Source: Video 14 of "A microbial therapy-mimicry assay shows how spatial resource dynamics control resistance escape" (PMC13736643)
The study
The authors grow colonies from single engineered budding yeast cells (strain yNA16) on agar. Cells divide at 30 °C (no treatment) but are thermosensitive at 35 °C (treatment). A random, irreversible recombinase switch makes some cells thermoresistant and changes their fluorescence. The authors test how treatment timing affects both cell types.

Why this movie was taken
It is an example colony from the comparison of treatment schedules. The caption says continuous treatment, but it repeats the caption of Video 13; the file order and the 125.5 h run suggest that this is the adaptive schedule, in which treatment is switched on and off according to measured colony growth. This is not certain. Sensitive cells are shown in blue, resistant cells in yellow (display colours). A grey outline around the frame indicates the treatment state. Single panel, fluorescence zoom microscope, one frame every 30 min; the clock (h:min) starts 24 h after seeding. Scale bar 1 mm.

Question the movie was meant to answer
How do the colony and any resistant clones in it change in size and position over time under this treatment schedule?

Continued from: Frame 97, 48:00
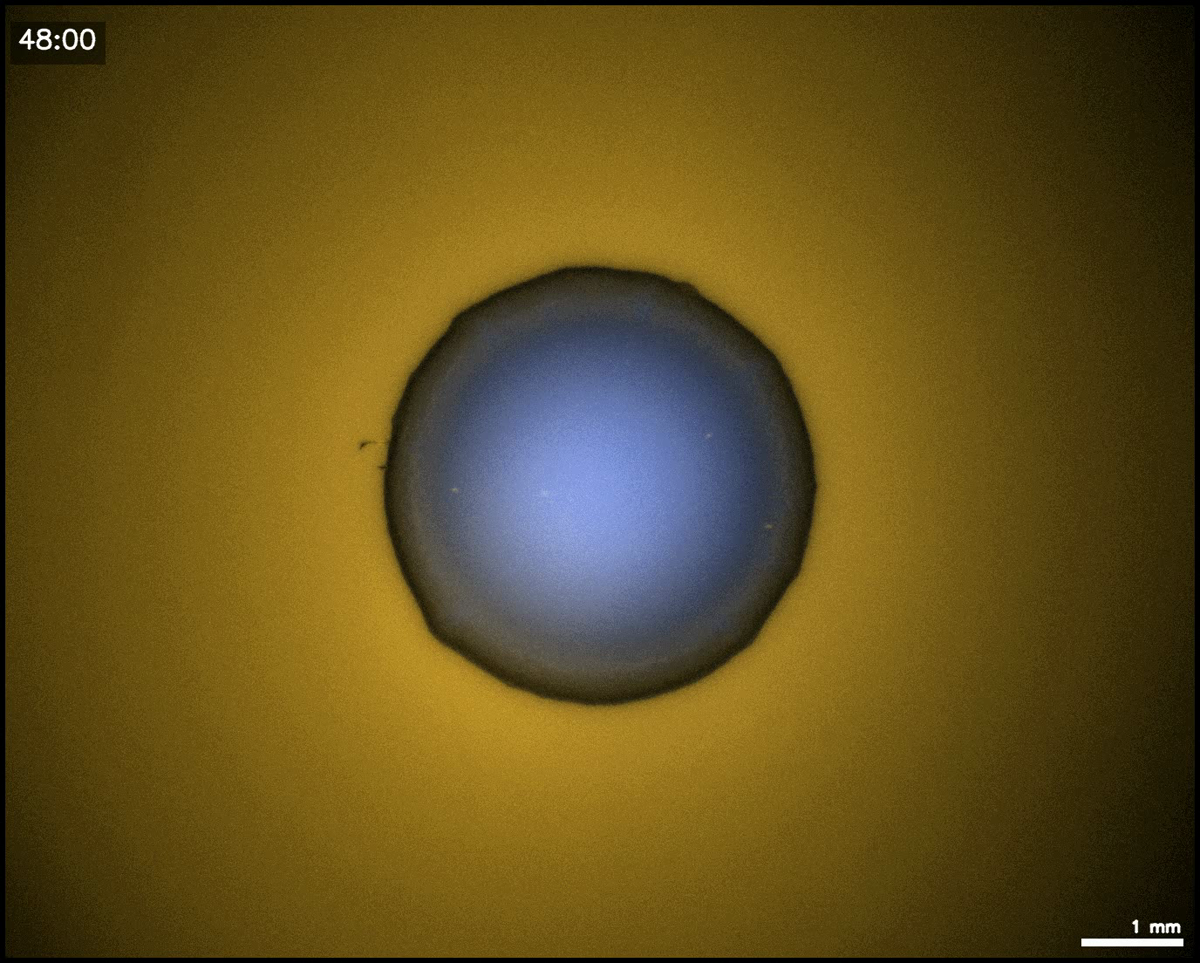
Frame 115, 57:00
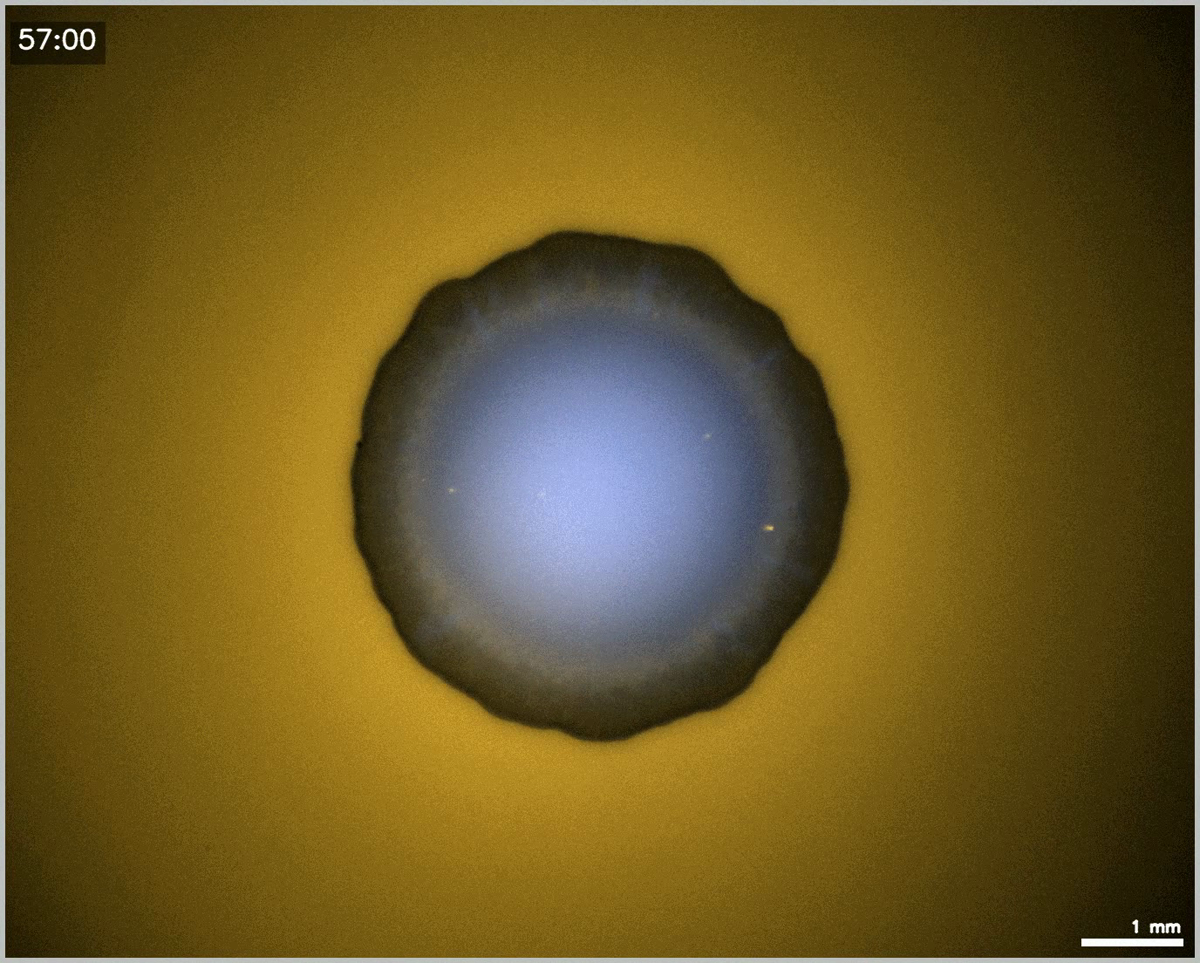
The rim cells have recovered from heat and are pushing outward again, so the colony widens from about 4.3 to 4.95 mm. Edge speed climbs gradually, from roughly 10 to over 50 µm per hour, probably because more rim cells resume cycling and their descendants multiply. This recovery argues against nutrient exhaustion as the main cause of the stall. Treatment returns at 54:30, once regrowth is well under way, strengthening the case for an adaptive schedule triggered by regrowth; no heat-induced slowing is visible yet.

The older specks barely move, even near the old rim, so the advance must come from cells outside them. These build a broad new band, dim in both reporters and probably still thin. Its margin breaks into lobes, and faint radial streaks of sensitive reporter cross it, which could mark separate lineages or seams between lobes.

No resistant sector stands out in the lobes. However, the speck nearest the rim, which first appeared shortly before 47:00, has become about five times more distinct in the resistant channel and grown to about 0.1 mm. It is probably a small switched clone that grew while its sensitive neighbours were stalled and is now being left behind the front.

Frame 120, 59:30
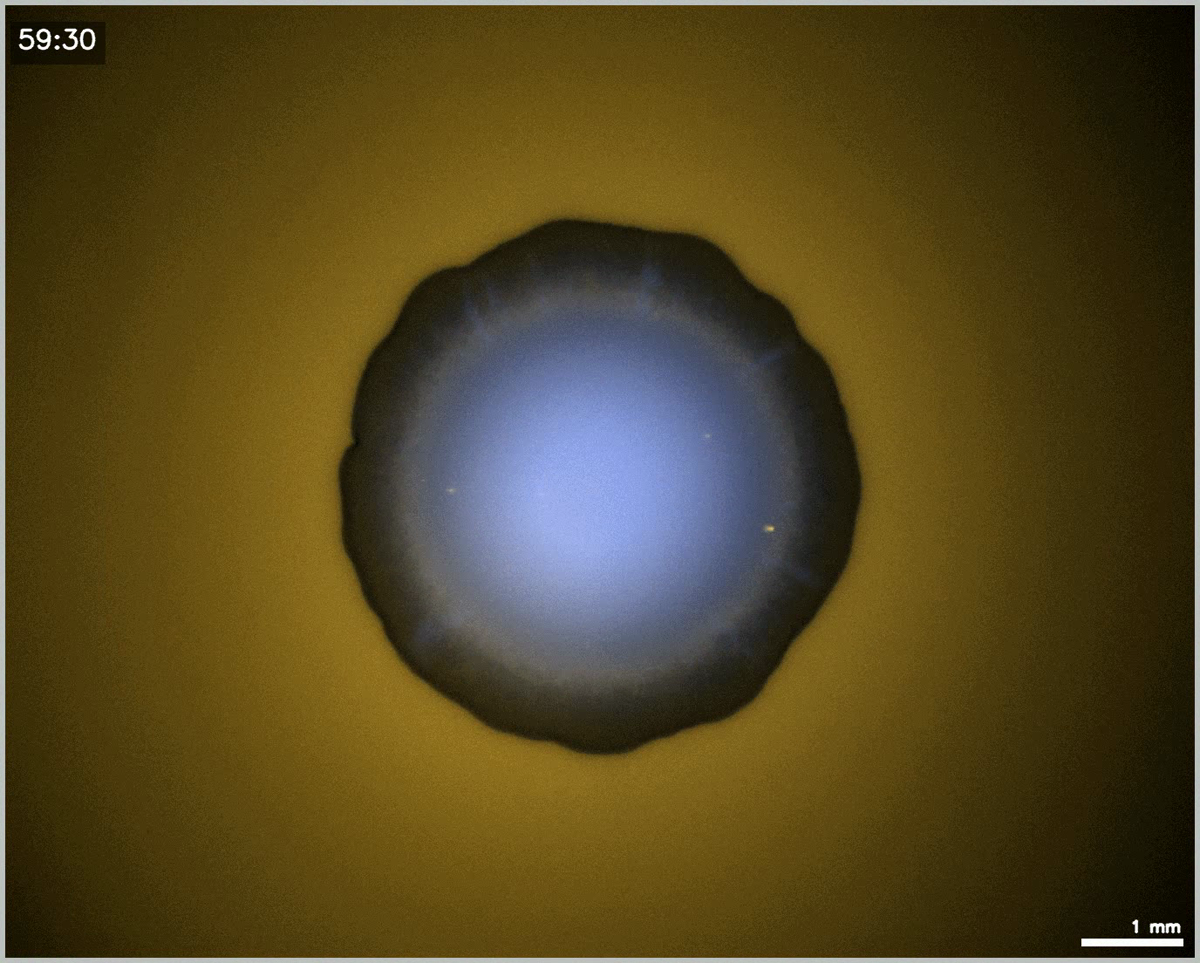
The rim cells are still expanding the colony quickly despite renewed heat. Its diameter rises from about 4.95 to 5.2 mm, although the edge has begun to slow, from just over 50 to roughly 40 µm per hour. Five hours into treatment, this resembles the lag after the first heating, when sensitive cells probably finished cycles before their thermosensitive function ran down. Continued growth is therefore not yet evidence of resistance.

The lobes keep advancing together. The clefts between them persist, and one deepens where the front has reached a particle lying on the agar: cells there lag while the neighbouring rim passes on both sides, and the particle is being engulfed as a small dark point. Radial streaks of sensitive reporter become more distinct around the old rim. Several seem to point toward indentations rather than lobe tips, so they may be seams where neighbouring lobes crowd and thicken, or slower sensitive patches.

The lobes stay dim in both reporters, leaving their genotype unresolved. The near-rim speck brightens no further, so if it is a switched clone its growth has levelled off behind the front. Resistant-channel signal fades in agar and colony together, so it says nothing about switching.

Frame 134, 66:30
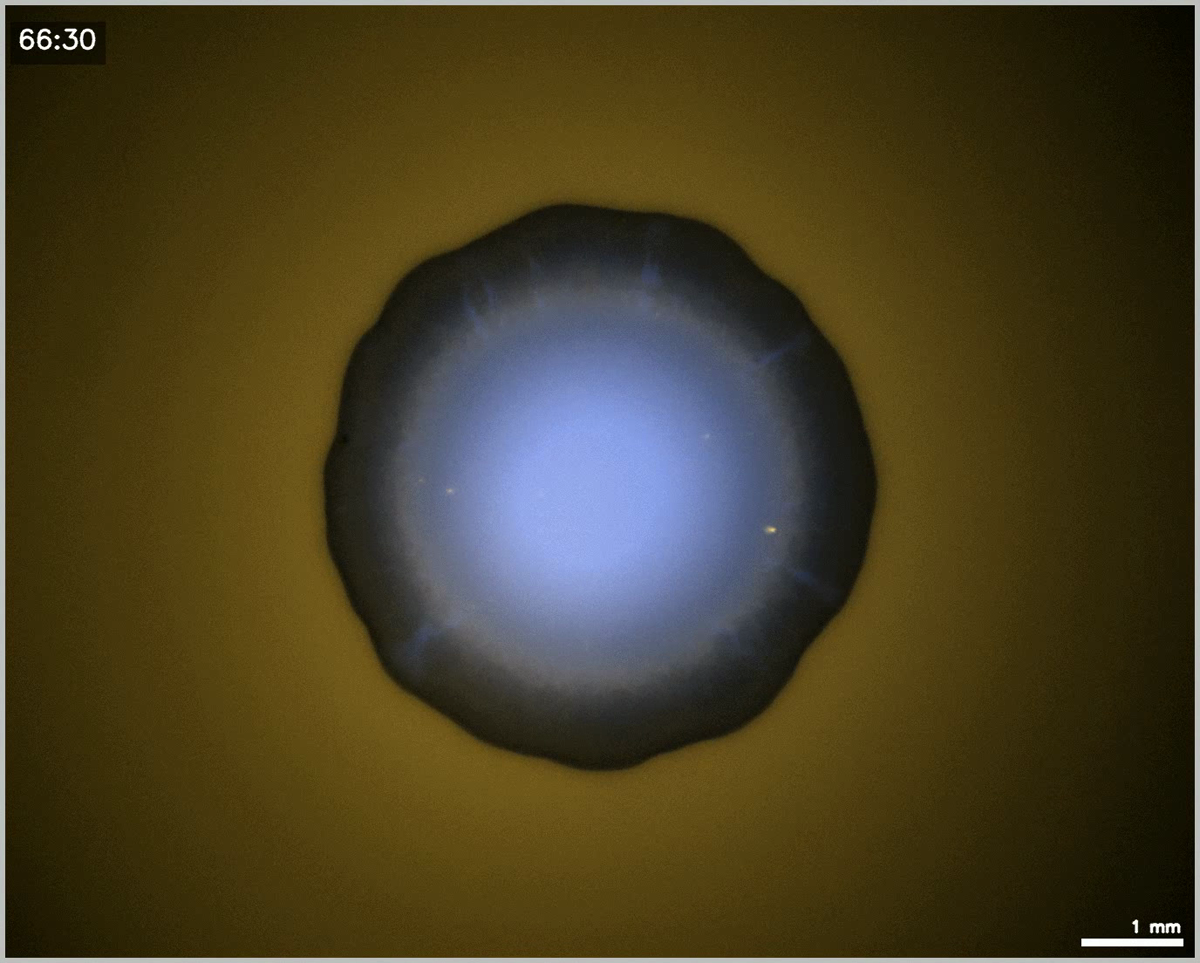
Heat is now stopping the colony a second time. Edge speed falls from about 40 µm per hour around 60:00 to 20-25 by 63:00 and about 10 by 66:30, leaving a diameter of about 5.5 mm with treatment still on. The slowdown becomes clear roughly 5-8 h after heating resumed and, like the first, is gradual, consistent with cells finishing a few cycles as the thermosensitive function fails. Because the margin slows on all sides, with no lobe running ahead, the lobes are probably mostly sensitive cells despite their weak reporter signal. A resistant clone large enough to drive a stretch of rim is unlikely, though small ones may hide.

The lobes and clefts keep nearly the same depth, as expected if all stretches of rim slow together. Cells close around the engulfed agar particle, whose dark point lies just inside the margin and has been carried slightly outward. The radial streaks of sensitive reporter sharpen and lengthen; some point toward remaining indentations, while one broadens into a wedge, which fits seams between crowded lobes or slower sensitive patches. The near-rim speck stays fixed, so nothing shows an expanding switched clone.

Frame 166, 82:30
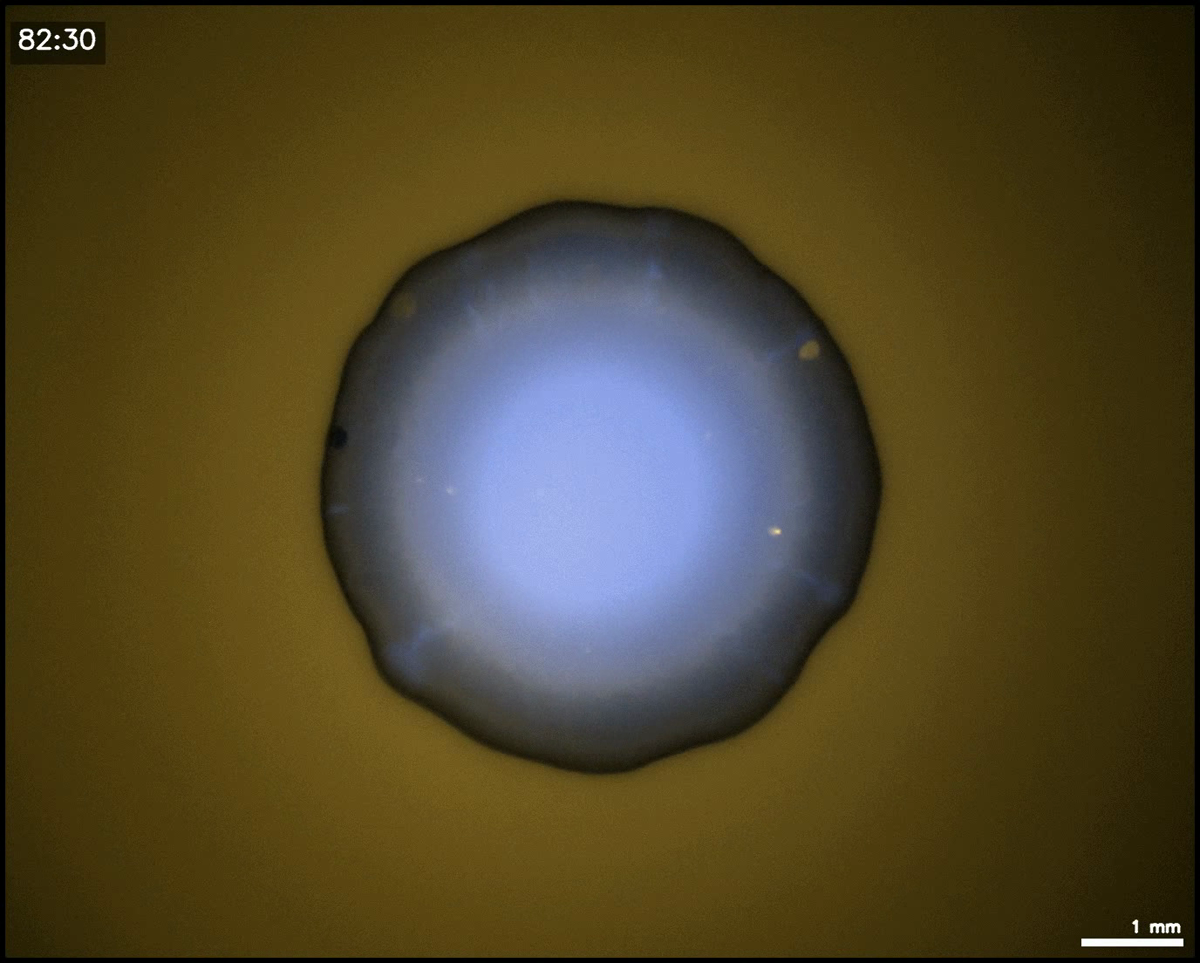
Resistant clones have probably now emerged: two resistant-reporter patches appear just behind the rim. One, beside the outer end of a sensitive-reporter streak, is just detectable by 71:00, clear by 74:30 and about 0.2 mm wide by 82:30. A dimmer one is faint by 77:00, clear by about 80:00 and enlarges. Unlike the older specks, both grow steadily, as dividing switched cells would.

Treatment ends at 70:30. The brighter clone is detectable within half an hour of that, so its founders had probably switched and begun outgrowing heat-impaired neighbours unseen, but most visible clone growth occurs at the permissive temperature while sensitive cells still lag. The colony widens barely 0.1 mm, to about 5.6 mm, and no bulge forms beside either patch. The clones may be hemmed in behind the front, perhaps thickening upward.

Sensitive reporter again spreads outward behind the stalled rim, as in the first stall. The dark point left by the engulfed agar particle enlarges into a round spot, dark in both channels. Growth suggests something living, such as a contaminant carried on the particle or a clone lacking both reporters, but a widening cavity is possible.

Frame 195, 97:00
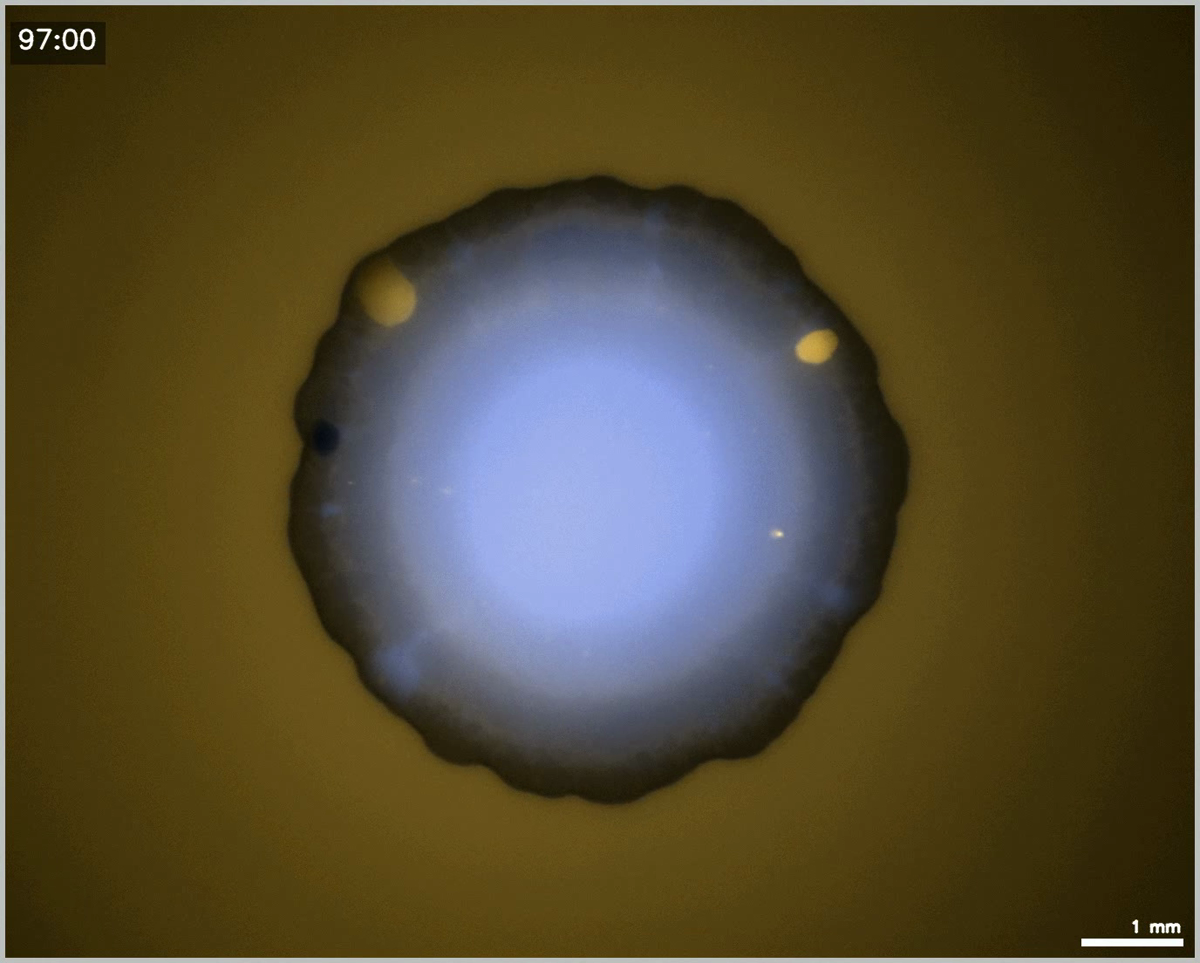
Resistant clones are expanding while sensitive rim cells recover from heat a second time. The brighter clone doubles from about 0.2 to 0.4 mm across. The fainter one overtakes it, reaching roughly 0.6 mm and growing much brighter, as a thickening mass of dividing switched cells would. Most of this growth precedes heating, which returns at 94:00, so heat is not directly favouring them for most of the interval; their advantage is probably that sensitive neighbours are still lagging.

Those neighbours barely move until about 88:00, roughly 17-18 h after release, much as before. The edge then accelerates to about 40 µm per hour, widening the colony to 6.1 mm. Its fine scallops suggest many small recovering patches. Their new band is leaving the brighter clone behind the front. The larger clone's dim outer part instead nearly reaches the margin, and the rim beside it forms a shoulder, advancing nearly 0.4 mm against about 0.3 mm on either side, so resistant cells there are probably already adding to outward growth.

The dark spot also enlarges and is carried outward with the rim, still dark in both channels and still compatible with a contaminant, a cavity or a reporter-negative clone.

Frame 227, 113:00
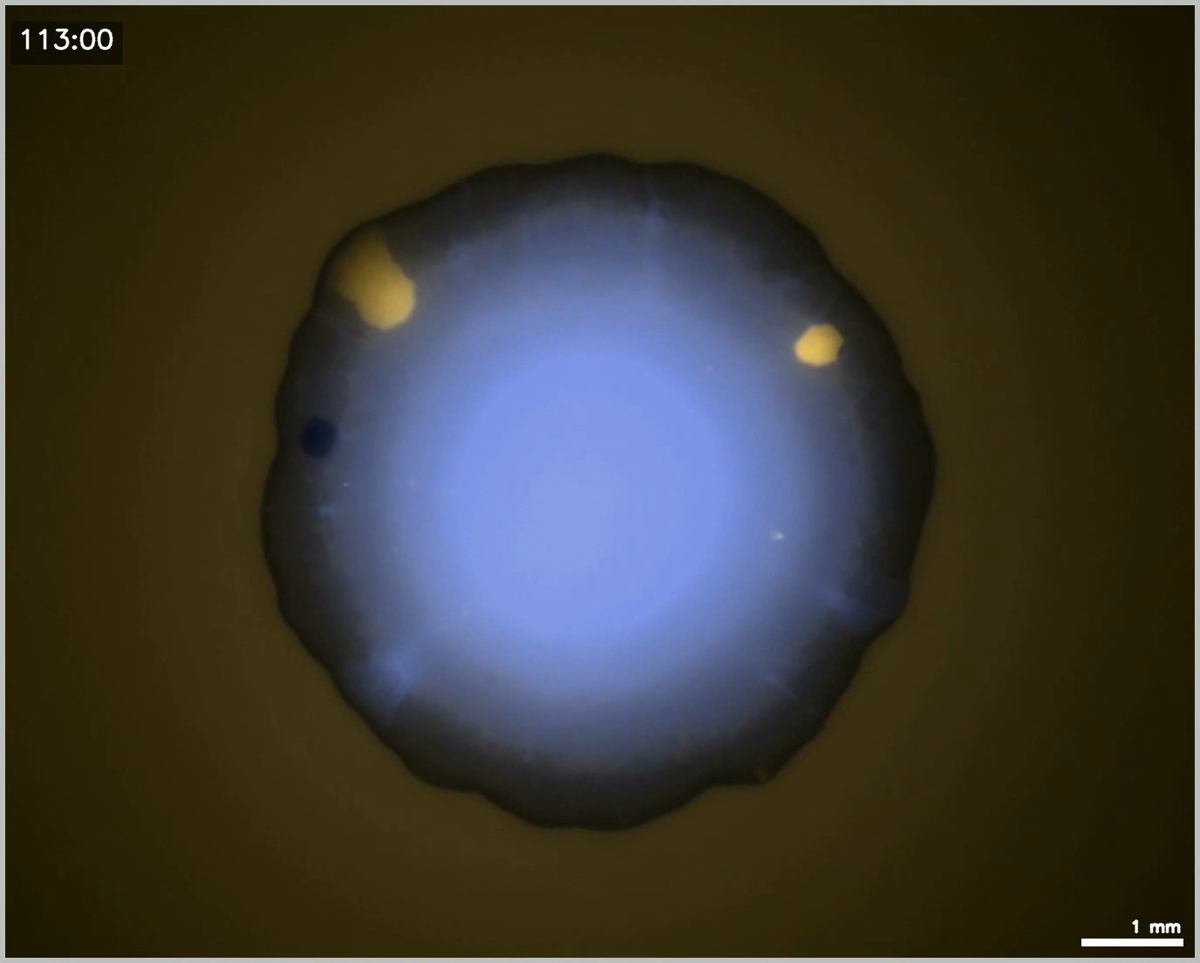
Heat is halting the sensitive rim for a third time, while resistant cells keep growing. The edge slows from about 40 µm per hour at 96:00 to 25 by 100:30, about 16 by 105:00 and under 5 by the end, leaving the colony 6.65 mm wide with treatment still on. The slowdown becomes clear 6-8 h after heating began, as before, and again fits a gradual loss of division capacity. The finest scallops blunt slightly, but the larger lobes persist.

The larger resistant clone lengthens from about 0.6 to 0.95 mm, almost entirely outward. Its inner boundary stays fixed while its outer part brightens and fans toward the rim, probably because cells there have better access to space and nutrients. The shoulder of margin beside it stays only slightly ahead of the rest. The other clone, enclosed by the earlier expansion, reaches only about 0.5 mm, so thermoresistance alone does not secure growth; position matters too.

The dark spot grows to about 0.35 mm, which keeps a reporter-negative clone or a contaminant possible. A faint resistant-channel speck at the rim opposite the larger clone, visible from about 110:00, may be another young clone.

